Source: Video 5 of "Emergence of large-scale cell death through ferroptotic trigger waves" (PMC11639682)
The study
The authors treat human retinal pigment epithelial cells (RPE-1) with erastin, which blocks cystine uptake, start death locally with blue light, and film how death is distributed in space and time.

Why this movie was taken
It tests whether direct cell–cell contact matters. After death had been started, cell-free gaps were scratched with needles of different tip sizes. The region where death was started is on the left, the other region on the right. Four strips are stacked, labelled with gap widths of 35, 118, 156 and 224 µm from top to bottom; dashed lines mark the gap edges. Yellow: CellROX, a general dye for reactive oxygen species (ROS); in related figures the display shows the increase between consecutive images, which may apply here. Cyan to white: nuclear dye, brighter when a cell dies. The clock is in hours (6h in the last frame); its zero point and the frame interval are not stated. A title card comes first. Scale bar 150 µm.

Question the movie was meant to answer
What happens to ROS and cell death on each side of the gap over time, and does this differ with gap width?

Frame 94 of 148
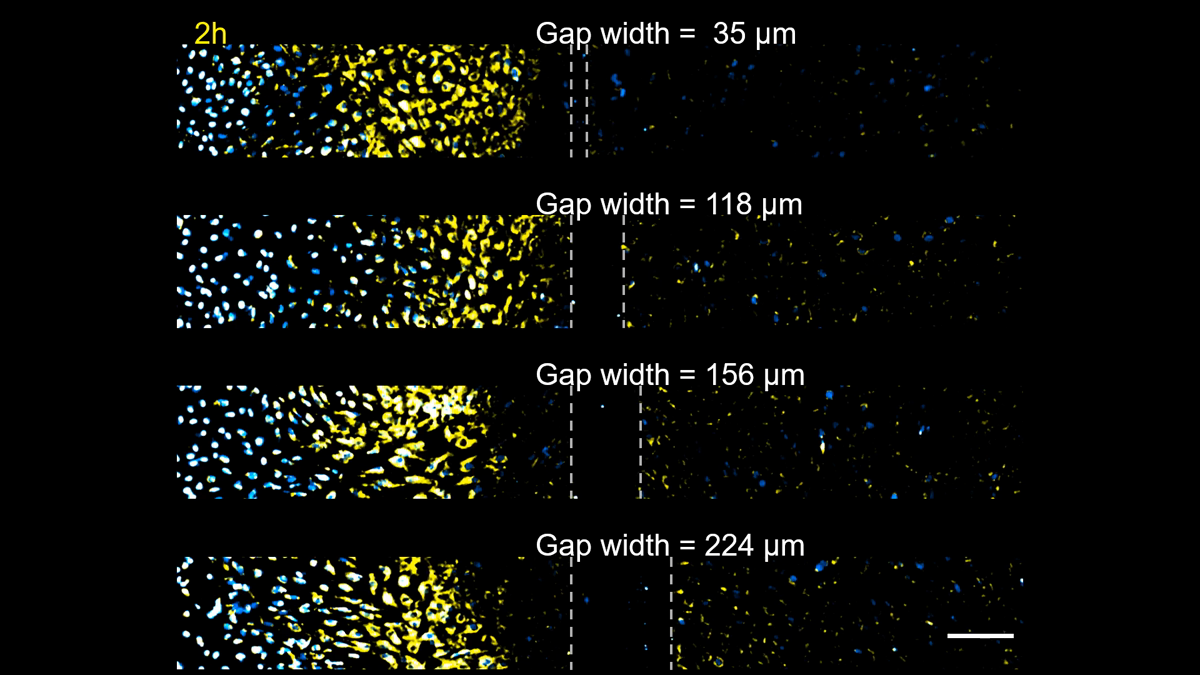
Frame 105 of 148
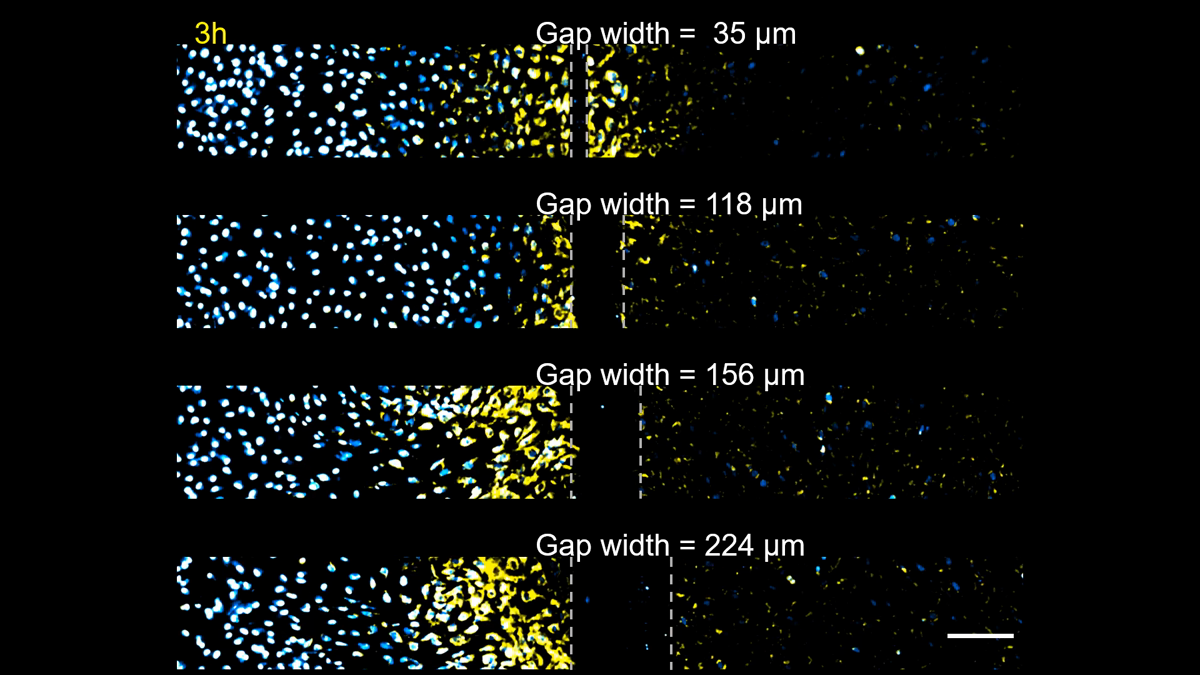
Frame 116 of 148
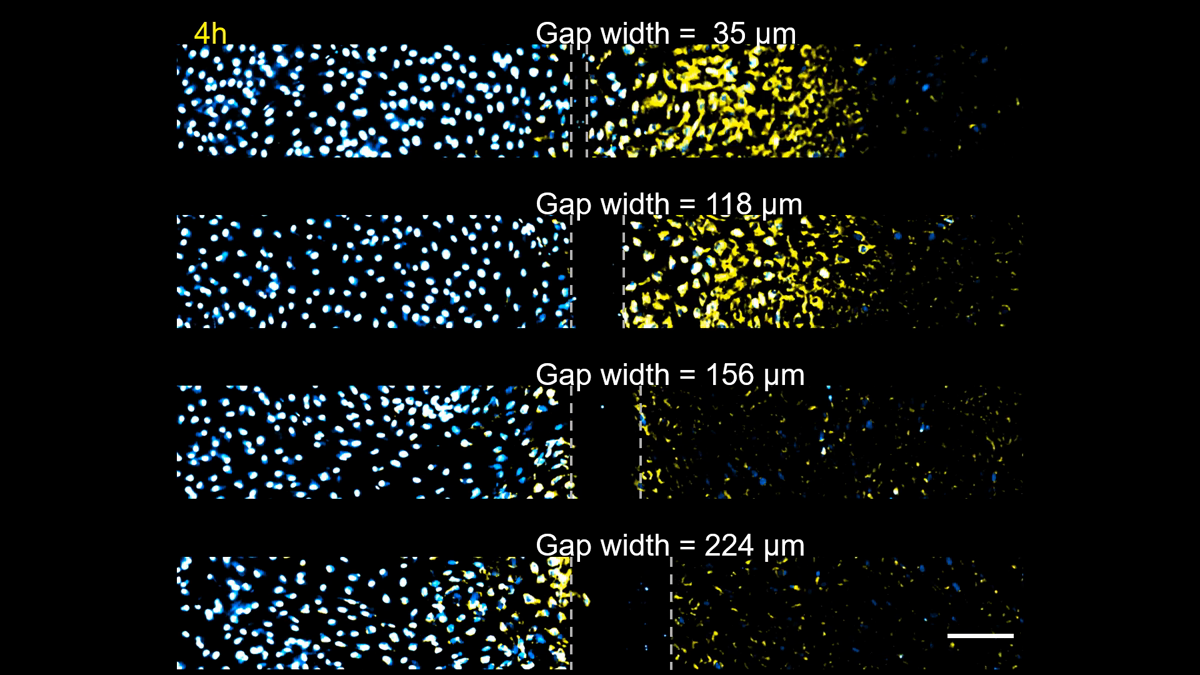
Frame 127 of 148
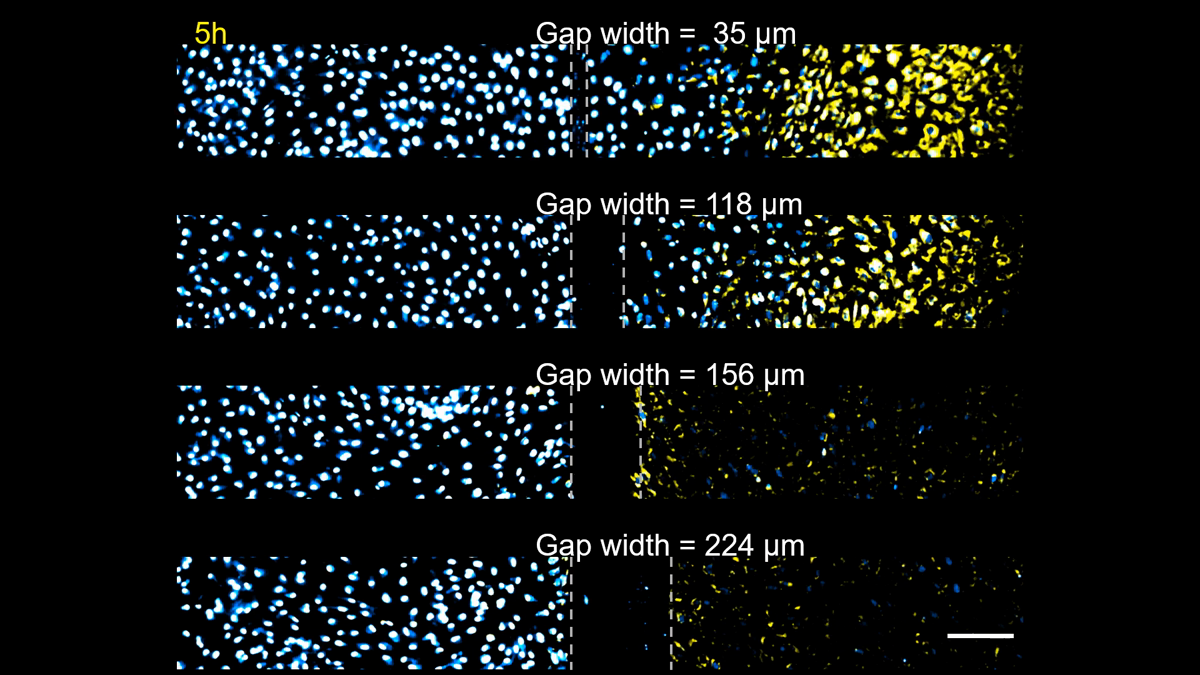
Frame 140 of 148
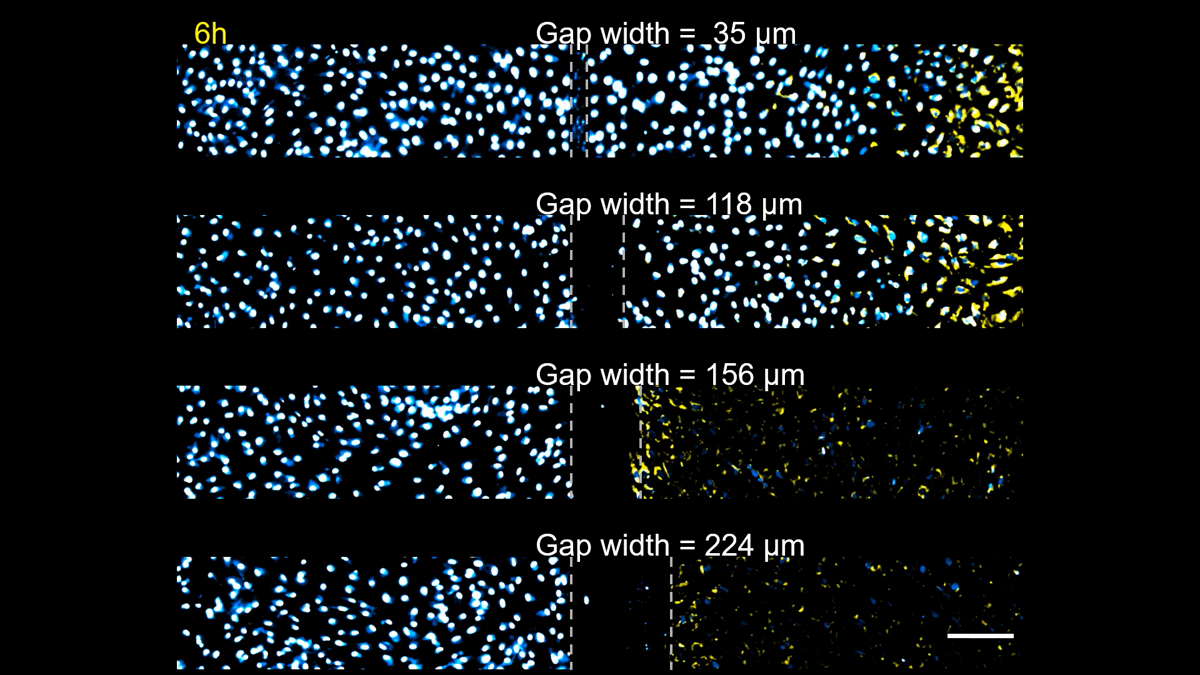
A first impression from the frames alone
Pause at the gap, then a catch-up jump over several hundred µm of far sheet. At 3h the far sheet has only a sparse CellROX edge band. By 4h dense CellROX extends more than 500 µm beyond the gap, then the front advances only about 290 µm in the next hour. A wave restarting at the edge at constant speed should not cover that distance so soon, unless it ignited right after 3h and then ran fast. Possible causes (inference): far cells were preloaded below threshold by a signal running ahead, longer erastin exposure made late cells easier to fire, or ignition was near-synchronous over a wide zone. The 35 µm far sheet also moved quickly in this hour, which favours preloading or time-dependent priming over a purely 118 µm effect.

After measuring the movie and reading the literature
Apparent jump after gap: mostly hourly sampling
In the one wave filmed crossing a 118 µm gap, cell death seems to stop and then leap ahead, but with one picture per hour its distance and average pace match uncut sheets, and only the brief lag at the gap is unusual.

In this experiment a ferroptosis wave reaches a scratched gap and must restart in cells beyond it. The first reader saw it barely visible at the far edge of a 118 µm gap at 3 h and more than 500 µm further on at 4 h, and suggested that far cells had been readied in advance.

Limits come first. This is one wave at one width, filmed as seven hourly images. No sub-hour image, repeat crossing or gap perfusion exists, so the cause cannot be tested here.

The raw appearance is there. Front steps are 457, 215, 148, 497 and 296 µm, and the 4 h reach is 450-560 µm depending on threshold. Because yellow is the increase since the previous image (Methods), the wide 4 h band is the distance swept in that hour.

The distance is ordinary. I masked a virtual 118 µm gap into uncut sheets. A reach as long as 448 µm occurred in 27% of 384, 57% of 225 and 53% of 196 overlapping placements. The two-hour pace, 323-345 µm/h including the gap, is also ordinary: ungapped means are 300 ± 63 and, at 10 µM erastin, 332 ± 99 µm/h.

The lag is less ordinary, and this counts against a pure sampling account. With the half-peak front, the short-then-long pair differs by 474 µm, found in 0.5%, 0% and 0% of virtual gaps. If the 3 h front is placed where half the strip already shows it in the far sheet, comparable pairs occur in 4-20%. A line fitted without 3 and 4 h leaves the wave 95-179 µm behind at 3 h and on schedule at 4 h; a line through 0-2 h leaves it 67 µm behind at 4 h and 108 µm at 5 h. A short real edge delay is likely; full recovery is not established.

Long-range preloading is not seen. Far-sheet ROS is flat beyond 120-180 µm before ignition; where the wave halted at 156 µm, the clear rise stays near the edge, with a faint wider rise by 6 h. Priming that this dye misses is untested. Longer erastin exposure goes with faster ungapped waves, but the 118 µm wave slows in the next hour.

The source paper, the nearest known work, plots these profiles in Fig. 2a and reports no sign of stalling; its marked peaks step by about 330, 330, 180, 330, 400 and 310 µm (eye reading). What is left is one unrepeated hint of a brief delay. Images every few minutes across repeated 100-120 µm gaps would settle it.

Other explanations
1. Brief real edge delay, then a slightly faster start in far cells warmed by signal that has already diffused (about 0.2). For: rarity of the lag in virtual gaps; a toy bistable model covers the first 100 µm after the edge in 13-16 min at low threshold, against 18.5 min at 324 µm/h. Against: the model also predicts a lasting 47-64 min delay, more than seen, and at high threshold no fast start.

2. Far cells preloaded over hundreds of µm (about 0.07). For: conditioned medium kills cells (Extended Data Fig. 5). Against: before ignition the 118 far sheet beyond 120-180 µm stays at 0.9-2.8 counts, as at 0 h; in the halted 156 strip the clear rise stays within about 180 µm, though a faint whole-sheet rise appears by 6 h (5.7 and 4.0 against about 2 at 260-500 µm), which counts slightly against my reading. Priming invisible to CellROX is not excluded.

3. Longer erastin exposure (contributor, about 0.1). For: ungapped steps rise from about 285 to 310-340 µm/h (MOESM7) and 201 to 397 at 10 µM, though start-up and curvature contribute; the 35 µm strip stays fast at 4-5 h (340-403). Against: the 118 strip slows to about 300.

4. Near-synchronous wide ignition (about 0.03). The 5 h band starts where the 4 h band ends (808 against 844 px), as for a moving front, but one-hour sampling cannot exclude it.

5. Oblique entry from outside the crop (contributor, about 0.2): the upper half leads at 3 and 4 h.

6. Unequal intervals. Death steps 2-3/3-4 h: 358/430, 305/255, 242/116 (gap-limited), 325/309 µm for 35, 118, 156, 224: no shared pattern; noisy, so weak evidence.

7. Saturation or rescaling: saturated share stable at 0.11-0.17.

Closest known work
PMC11639682 (source, opened): nearest. Same wave, same hourly profiles, 'no sign of stalling', constant speed, speed rising with erastin. Left as new: only an hour-by-hour reading of one crossing, showing a lag at 3 h that the text does not mention.

PMC11947162 (opened at passages): contact-dependent ferroptosis spread in HeLa cells over about one cell diameter; no gap-crossing kinetics in the passages read.

PMC13503882 (review, opened at passages): constant-speed trigger waves and extracellular priming; no pause or catch-up at gaps in the passages read.

PMC13440254, PMC12838113 (not opened): reviews seen in search. Four searches returned no report of post-gap acceleration.

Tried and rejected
Finer kymograph: impossible. My first line-fit argument, that 4 h lies within 4 µm of a line, was weak because 4 h was in the fit; replaced by fits leaving it out. My first control figure, 1-4% slow-then-fast pairs, used no gap; replaced by virtual gaps. Unequal intervals: no consistent sign. Saturation: stable. Preloading by distance: nothing clear beyond 120-180 µm before ignition, while the same measure readily sees wave and edge rise. The gap simulation failed once and was rerun; it gave the one-hour post-edge distance only for a = 0.3 (291-317 µm), shorter than the 450-500 µm seen, which counts against a plain model with that setting. Fig. 2a arrows are eye readings.

